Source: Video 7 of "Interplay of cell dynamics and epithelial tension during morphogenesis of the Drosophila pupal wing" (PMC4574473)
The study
The authors film the developing wing epithelium in living Drosophila pupae, track its cells, and calculate how cell behaviours and mechanical stress contribute to tissue shape. Dumpy is a very large apical extracellular matrix protein.

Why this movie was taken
It maps deformation in a dumpy-ov1 (hypomorphic) mutant wing, for comparison with a matching wild-type movie. Greyscale is E-Cadherin:GFP, marking cell outlines (projected, stitched tiles). The same wing is repeated in five panels: tissue shear (cyan), and shear by cell elongation (green), correlations (magenta; correlated cell shape changes and rotations), cell divisions (orange) and T1 (red; cell neighbour exchanges). Each line's orientation gives the shear axis and its length the rate, averaged in squares of about 26 × 26 µm. The hinge side (proximal) is left, distal is right, anterior is up. The wing was imaged about every 5 min; the printed clock, in hours after puparium formation (hAPF), runs from about 15.8 to 35.3. No scale bar is visible.

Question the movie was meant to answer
How are tissue shear and each cellular contribution oriented and distributed across the dumpy mutant wing, and how do they change over time?

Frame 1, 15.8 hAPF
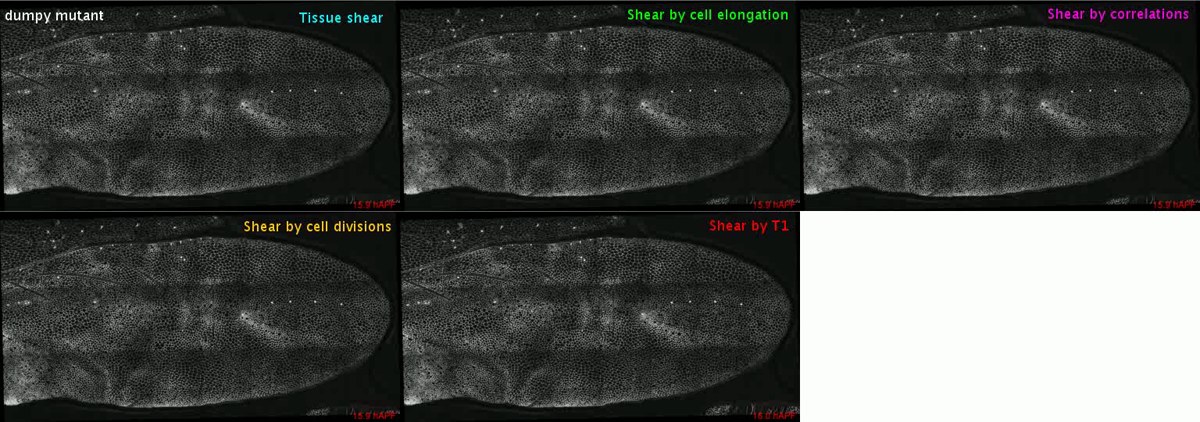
The pupal wing blade is an epithelial sheet whose cells are joined near their apical surfaces by E-Cadherin adherens junctions, so the labelled junctions outline each cell. In wild type, contraction of the proximal hinge pulls on the blade, while extracellular matrix containing Dumpy anchors the margin to the overlying cuticle. Hinge pull against this anchorage builds proximal-distal tension, and the blade becomes longer and narrower. Cells can accommodate that shear by elongating, dividing along an axis, exchanging neighbours (T1) or making correlated shape changes and rotations. Weakening Dumpy tests what happens when the resistance at the margin is reduced.

At 15.8 hAPF the mutant blade is still broad, with a smoothly rounded distal tip and a continuous margin, so any failure of anchorage has not yet grossly distorted its shape. Its cells form a fine, tightly packed mesh, and most outlines in the close-up look compact rather than strongly stretched. A row of bright spots toward the tip probably marks sensory organ cells along a vein, while the nature of the bright oblique streak is unclear. Straight dark bands come from tile stitching, not loss of E-Cadherin. No shear lines are drawn yet, so this frame gives the starting geometry, not deformation rates.

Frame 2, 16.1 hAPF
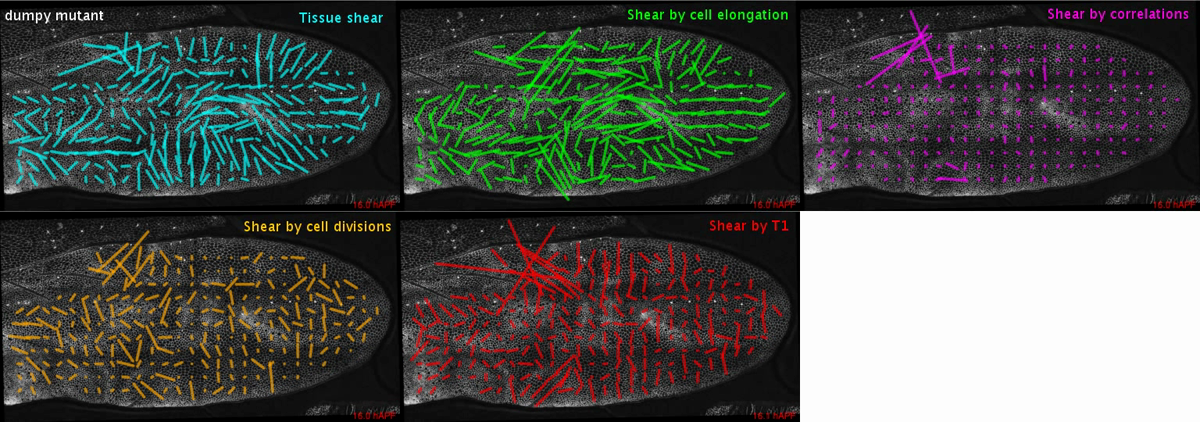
The wing blade is already deforming, but region by region rather than as one coherent stretch. Tissue shear runs mainly proximal-distal in the posterior-proximal blade and the central distal region, but turns oblique or anterior-posterior in mid-blade and toward the distal flanks. The blade's outline barely changes, so these are early local rates, not yet a reshaped wing.

Cell shape change is a major contributor: elongation shear is strong and tends toward proximal-distal in the central distal blade. There, and anteriorly, many T1 lines instead lie anterior-posterior, so neighbour exchanges oppose lengthening while cells stretch. This resembles early wild-type wings, where the two modes also oppose each other. Divisions contribute in patches without a shared axis, and correlations are small almost everywhere.

The long, crossing lines at the anterior-proximal edge, present in several components, are probably inflated by poor tracking or few cells. Proximal pulling is plausible, but this single noisy map cannot establish it or a Dumpy-specific defect.

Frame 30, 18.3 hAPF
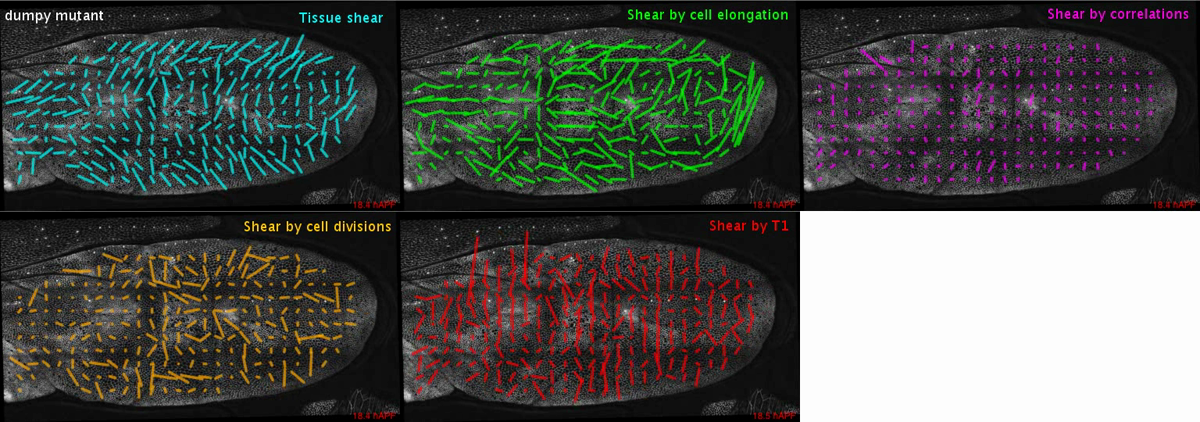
The mutant blade is shifting from patchy deformation to an organised, fan-like pattern. Tissue shear splays distally toward the anterior and posterior margins, while mid-blade becomes largely anterior-posterior. The proximal-distal stretch seen earlier in the central distal blade has faded. The bright E-Cadherin spot near the future anterior crossvein has moved about 30 µm toward the hinge and the tip about 23 µm, and the tip looks blunter. The distal blade between them is therefore only about 3% longer: hinge pull, if that is what moves this tissue, is mostly carrying the margin along rather than stretching the blade, as expected from weak anchorage, although this movie does not measure tension or attachment.

Most proximal and central cells still elongate proximal-distally, but widespread T1 shear lies anterior-posterior. Neighbour exchange therefore offsets much of the cell stretching, and tissue lengthening stays small. Near the tip, elongation shear instead strengthens along the margin, so cells there are probably widening anterior-posteriorly as the tip retracts.

Division shear remains patchy, and correlations stay small. The crossing anterior-proximal lines largely fade, supporting the earlier suspicion of a measurement artefact.

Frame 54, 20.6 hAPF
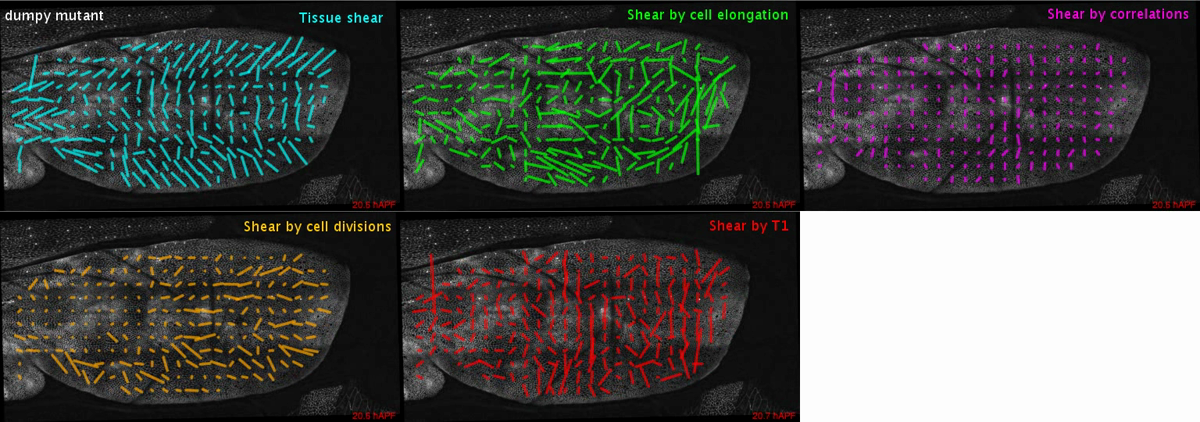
The margin of the mutant blade gives way unevenly, and the blade stops lengthening. The central and posterior parts of the distal edge draw back by about 60 µm, while the anterior-distal margin almost stands still between about 18.5 and 20 hAPF. The rounded tip thus becomes a blunt, slanted edge with an anterior-distal corner. The spot near the future anterior crossvein moves about 45 µm in the same direction, so most of the retraction is displacement toward the hinge; the distal blade itself shortens by about 6%. Weakened Dumpy probably lets hinge contraction pull the margin inward, with residual anterior attachment explaining the slant, though neither attachment nor force is measured.

Tissue shear points strongly toward the new corner and fans toward the posterior margin, while the mid-blade and central distal blade deform mostly anterior-posteriorly. T1 shear becomes more consistently anterior-posterior, is strongest near 19.5 hAPF, and is already weakening. Division shear, earlier patchy, now aligns largely proximal-distally in the distal half, but is outweighed there. Elongation shear along the retracting tip has weakened and lost coherence. The lone, very long elongation line near the tip appears suddenly and is probably a tracking artefact.

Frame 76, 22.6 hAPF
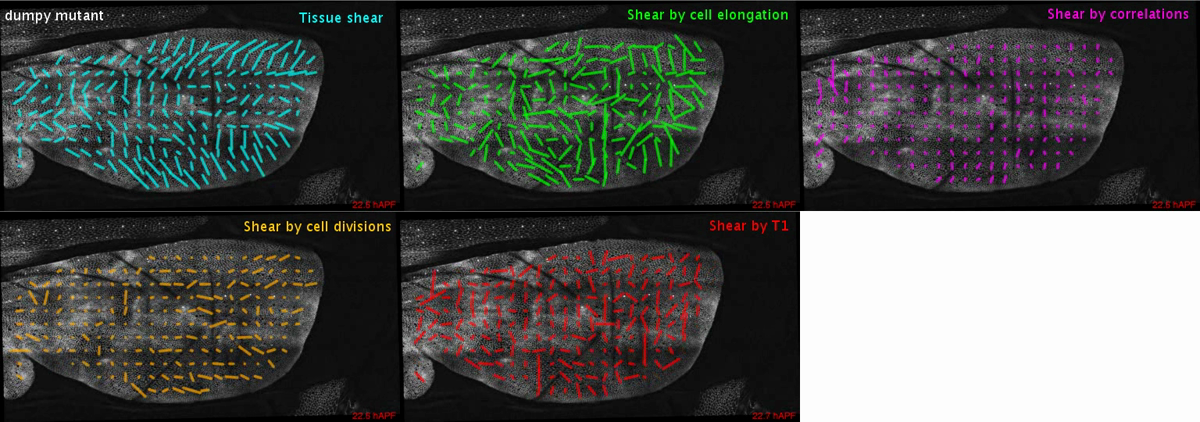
The whole distal margin now travels toward the hinge together. Anterior corner, centre and posterior edge all move about 50 µm, near 25 µm per hour, so whatever held the anterior-distal margin back before 20 hAPF no longer does. The anterior crossvein region moves about 40 µm the same way and the distal blade shortens by about 5%, so this is mostly displacement, with a little true shortening. Hinge contraction against a weakly held margin remains the likely driver, though force is not measured. Tissue shear still fans toward the anterior-distal corner and posterior margin, but near the middle of the tip it turns more proximal-distal, so the retracting edge is no longer simply widening.

The early cellular opposition is dissolving. T1 shear shortens and loses its shared anterior-posterior axis, while elongation shear loses its net proximal-distal bias at about 22 hAPF, surviving mainly proximally. Division shear also weakens, perhaps as the division wave wanes. In the posterior-distal blade, elongation shear swings from running along the margin to pointing toward it, matching the tissue fan, so cell shape change carries more of the local deformation there. In the study's matching wild-type wing, T1 shear has already switched to proximal-distal by about 21 hAPF; in this mutant no switch is evident yet.

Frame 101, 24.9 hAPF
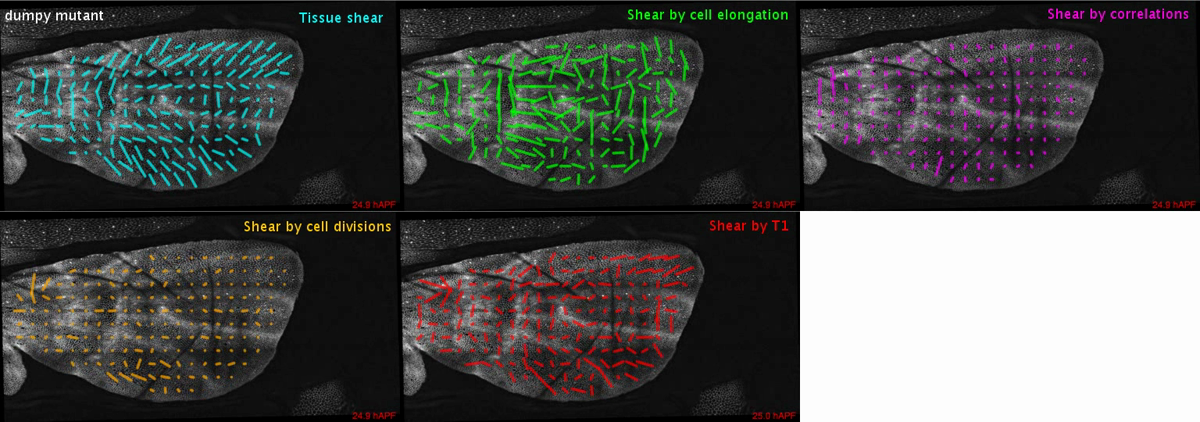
The mutant blade has begun the T1 reversal that was absent at 22.6 hAPF. Along the anterior blade, short, disordered T1 lines lengthen and align proximal-distally from about 23 hAPF. In the posterior blade many tilt toward the margin by about 23.5, matching the tissue-shear fan, while central and proximal T1s remain mixed.

Elongation shear shifts the opposite way near the tip, becoming mostly anterior-posterior. These lines show rates, so distal cells are probably losing proximal-distal elongation as neighbour exchange takes up the strain. The alignment of elongation with the posterior-distal fan at 22.6 hAPF was therefore transient, though strong proximal-distal elongation persists farther proximally. Division shear is now tiny except in a posterior patch, supporting a waning division wave.

The distal edge still moves inward, by about one and a half squares anteriorly and nearly two centrally and posteriorly, so the slant deepens. The anterior crossvein region moves almost as far, about 40 µm, so the blade is mainly carried toward the hinge, and its distal part shortens by only about 3%. Tissue shear weakens near the tip, as expected of bulk displacement. A wild-type-like switch thus starts despite reduced Dumpy, but without lengthening the blade.

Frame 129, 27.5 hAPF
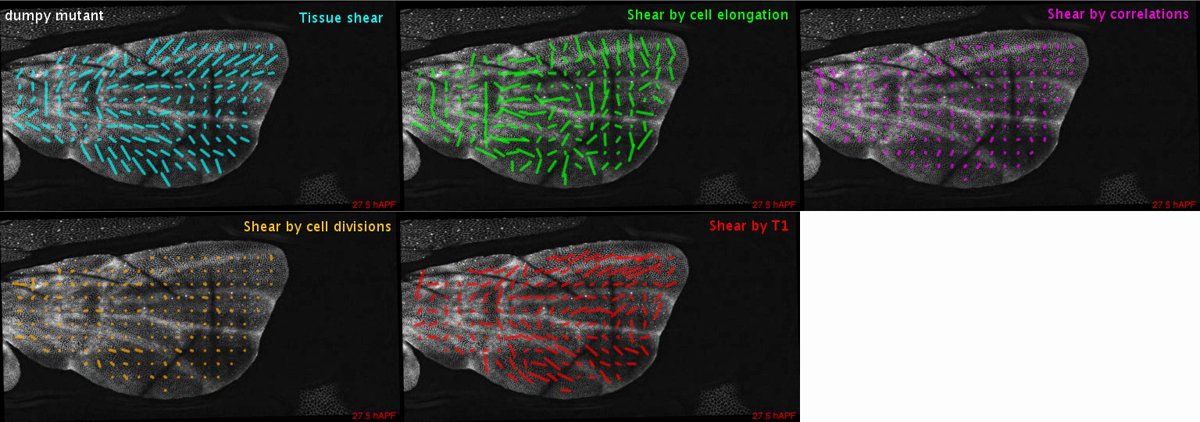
Cell rearrangement has become the main orderly source of proximal-distal shear. The T1 switch seen anteriorly at 24.9 hAPF now reaches the centre and proximal blade, at about 25 hAPF, and T1 shear forms a nearly blade-wide proximal-distal fan, angled toward the posterior margin. Tissue shear follows it, including near the middle of the tip, where anterior-posterior lines have turned proximal-distal.

Distal and many posterior cells now have elongation shear roughly across the T1 axis, so they are probably rounding up as exchanges relieve their stretch. Proximal-central cells still add proximal-distal elongation, so relaxation is not uniform. Division shear has almost vanished, including the posterior patch, consistent with the division wave ending.

The distal edge retracts by one to one and a half squares, but the anterior crossvein region moves about 33 µm with it and the distance between them falls only about 2%. The blade is thus sliding toward the hinge rather than collapsing, with the fan of shear too weak to lengthen it appreciably along vein L3. The longitudinal E-Cadherin bands also sharpen, probably as veins refine. Reduced Dumpy therefore has not prevented the coordinated T1 switch, though its cause is not measured here.

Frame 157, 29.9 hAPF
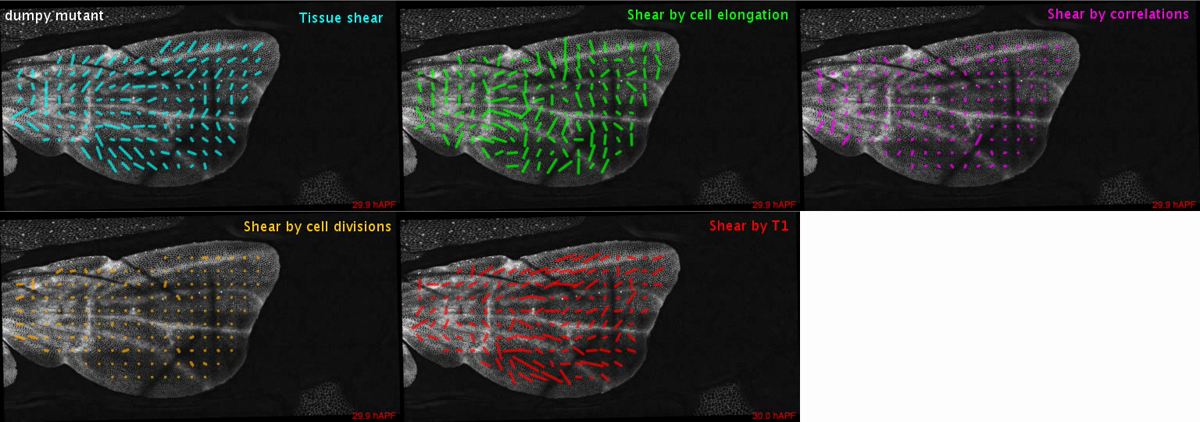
Cell rearrangement continues to act proximal-distally, but it is now spent increasingly on relaxing cell shape rather than reshaping the tissue. T1 shear becomes more uniformly proximal-distal through the central and proximal blade and stays strong in the posterior fan, while easing along the anterior-distal edge where the switch began. Opposing it, anterior-posterior elongation shear strengthens through mid-blade, and the zone of proximal-distal stretching weakens and recedes toward the hinge. More cells are therefore probably losing elongation as they exchange neighbours.

Because the two contributions oppose each other, tissue shear keeps its fan but shrinks, especially distally. Division shear remains negligible, and correlations stay small apart from an isolated posterior line that is likely noise. The distal edge retracts by half to nearly one square. The anterior crossvein region keeps pace, so blade length holds steady, and both now move at about 9 µm per hour, half their speed at 20-24 hAPF. This fits weakening hinge pull better than a margin newly held fast, though neither force nor attachment is measured. Sharper E-Cadherin along the veins, with a curved transverse band posteriorly, probably marks vein and crossvein refinement.

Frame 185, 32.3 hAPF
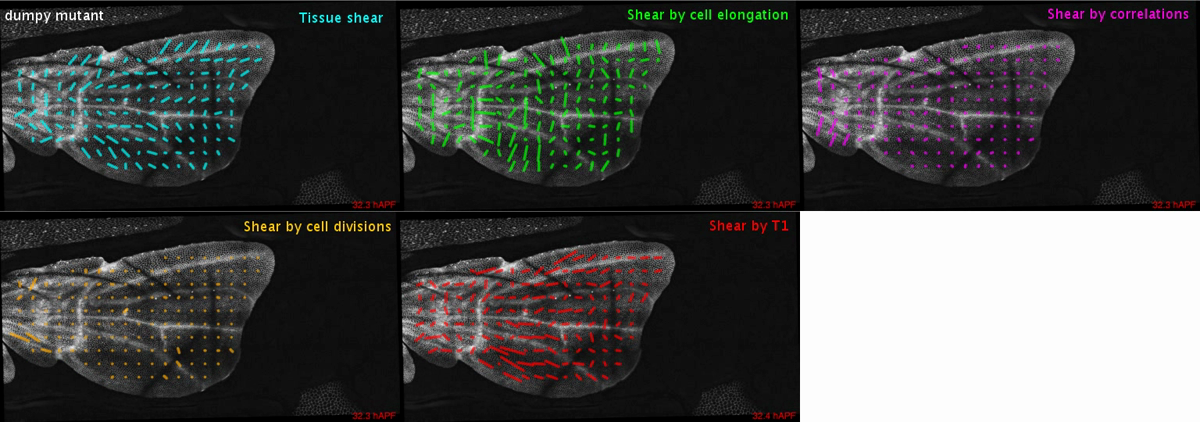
Relaxation of cell shape has now spread through almost the whole mutant blade. The proximal-central cells, the last region still adding proximal-distal elongation, have switched over from about 30 hAPF: their elongation shear turns progressively anterior-posterior, reaching the proximal transverse band of E-Cadherin. T1 shear stays proximal-distal and becomes more parallel, with the oblique posterior fan partly straightening and shortening. Neighbour exchange is therefore probably relieving stretch stored earlier, as in the late phase of wild-type wings.

Because the two contributions largely cancel, tissue shear is weak in the centre and distal blade. Oblique stretch persists along the anterior-distal edge and in the posterior-proximal blade. The distal edge moves inward by about half a square, matched by the anterior crossvein region, so the blade still drifts slowly toward the hinge while its slanted shape is nearly settled. Reduced Dumpy thus seems to alter final shape more than the ability to relax cells.

Division shear remains negligible across most of the blade. The isolated posterior correlation line is gone, supporting noise; stronger correlation lines at the proximal boundary are also suspect. E-Cadherin sharpens further along the veins and probable posterior crossvein.

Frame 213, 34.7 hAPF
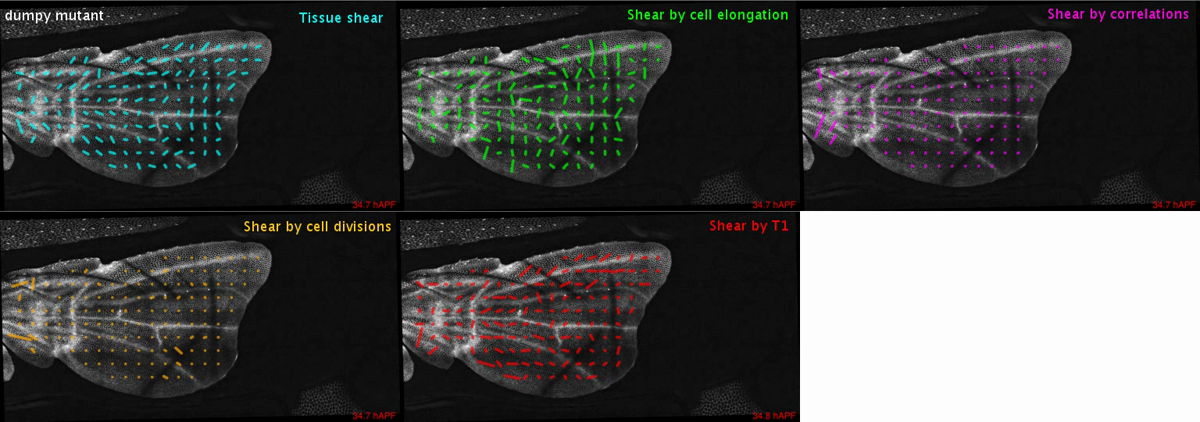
The mutant blade is winding down: cells still exchange neighbours and relax their shapes, but more slowly. T1 shear keeps its mainly proximal-distal axis yet shortens through the central and posterior blade, where the long oblique lines have largely gone. Elongation shear, still mostly anterior-posterior there, shortens too, and proximal cells lose the strong shared axis seen at 32.3 hAPF. The joint decline suggests that stored cell elongation is running out and, with it, the drive for exchange; falling hinge pull or stiffer junctions could also slow rearrangement, and neither is measured. The decline is not smooth: anterior-distal elongation shear peaks near 33 hAPF, nearly fades by 33.7, and is again strongly anterior-posterior now, so relaxation there probably comes in bursts or the local estimate is noisy.

Tissue shear falls further, especially in the posterior-proximal blade. The distal edge retracts by about a quarter of a square, but by about half a square between veins L3 and L4, where the edge is now gently notched; the crossvein region moves only about 10 µm. The short, slanted shape is therefore nearly fixed. Division and correlation shear remain negligible across most of the blade; their persistent lines near the hinge, like the isolated posterior division line, probably reflect tracking errors.

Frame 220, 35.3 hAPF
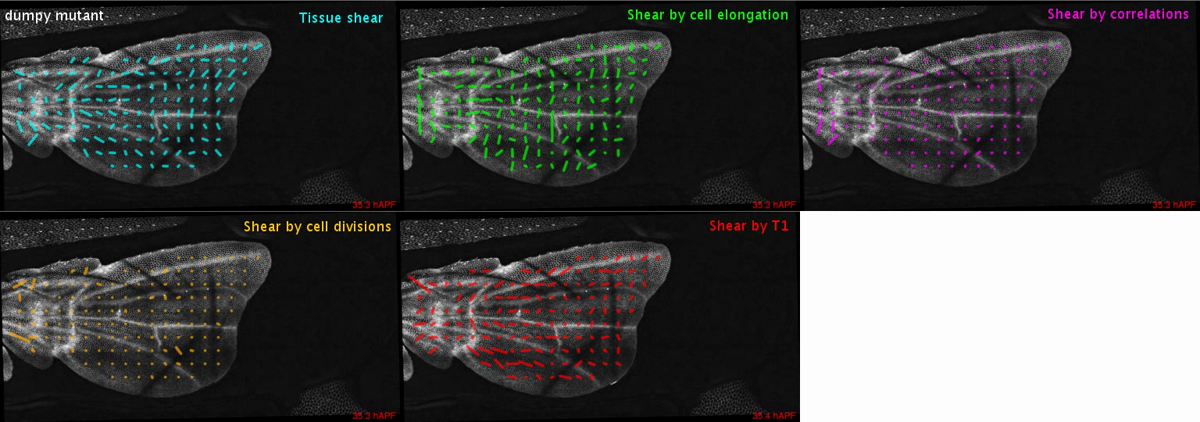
The mutant blade has essentially reached its final shape in this movie: over this last half hour its outline and slanted distal edge barely move, while its cells keep making small, local adjustments. The main change is anterior-distal, where the strong anterior-posterior elongation shear fades into shorter, mixed lines and T1 shear shortens with it. Because the same region also dipped and recovered about an hour earlier, this may be another fluctuation rather than the end of relaxation.

In the posterior-proximal blade, T1 and tissue shear neither lengthen nor fade; proximal-distal exchange continues there against anterior-posterior elongation shear. The slowdown is thus uneven. The long elongation line beside the posterior crossvein is isolated and probably noise, as are the lines near the hinge.

Across the movie, cells in this mutant still divide, switch T1 direction and relax, yet the blade ends short and blunt: its distal part moves toward the hinge almost as a unit and finishes about 15% shorter along vein L3, whereas the same stretch of the study's matching wild-type wing lengthens by about half while its tip stays in place. That fits reduced Dumpy weakening margin resistance rather than disabling cell rearrangement.

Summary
The pupal wing blade changes shape as hinge contraction pulls on an epithelium anchored to cuticle through Dumpy-containing matrix; that mechanism comes from other work (PMC10843330). In this mutant the margin does not hold. The distal edge moves hingeward by up to about 280 µm, fastest between about 18 and 25 hAPF, leaving a short, slanted blade with a protruding anterior-distal corner. The anterior crossvein region moves about 240 µm the same way, so most of this is displacement of the whole blade, as reported after dumpy knockdown (PMC11806038). The distal blade lengthens slightly until about 17.6 hAPF, shortens until about 25, and then nearly holds its length, ending about 15% shorter along vein L3.

Early on, many cells elongate proximal-distally while T1s run mostly anterior-posterior. Divisions contribute proximal-distal shear distally around 20 hAPF, then wane. T1s switch to proximal-distal from about 23 hAPF, anteriorly first, and form a nearly blade-wide fan by 27.5. Elongation shear turns anterior-posterior, first distally and across most of the blade by 32.3, so cells are probably losing stored stretch through neighbour exchange. Tissue shear weakens as the two oppose each other.

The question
The movie answers this largely. At 20.6 hAPF, tissue shear fans toward the anterior-distal corner and posterior margin but is largely anterior-posterior centrally. T1 shear is mainly anterior-posterior, division shear proximal-distal distally, and elongation shear regionally mixed. By 32.3, proximal-distal T1 shear opposes anterior-posterior elongation shear, and at 35.3 most rates are small. Correlations stay small except in suspect regions near the hinge. Compared with the study's wild-type maps, the mutant differs in three ways: wild-type tissue shear keeps a proximal-distal bias where the mutant's turns anterior-posterior at about 18-23 hAPF; wild-type T1s reverse about two and a half hours earlier, near 21 hAPF; and they align more tightly. This is one wing each. The lines carry no numbers or errors, so exact budgets are not readable, and force was not measured.

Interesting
1. The anterior-distal margin almost stops between about 18.5 and 20 hAPF while the rest of the edge retracts, then moves at the same speed as its neighbours. This pause makes the corner. A residual anterior anchor that later fails would explain it; uneven pull is an alternative. The pause is certain, the cause is not. Image Dumpy and margin-cuticle contacts through 20 hAPF, and cut them locally by laser.

2. T1 reversal appears anteriorly first and reaches the central and proximal blade about two hours later, with elongation reversal also spreading toward the hinge. The wild-type wing likewise reverses proximally last, so the proximal lag is not peculiar to dumpy, but the delay may be. Falling tension or a regional timing programme could set it. Confidence in the order is moderate. Compare replicate wings, measure laser-ablation recoil along the axis, and alter hinge contraction.

3. Division shear still aligns proximal-distally near 20 hAPF, about as well as in wild type, although dumpy knockdown elsewhere made divisions more anterior-posterior (PMC7617321). This hypomorph may retain enough tension, or shear from divisions may not mirror their orientation. Confidence is low from one wing. Score division angles and recoil in both genotypes.

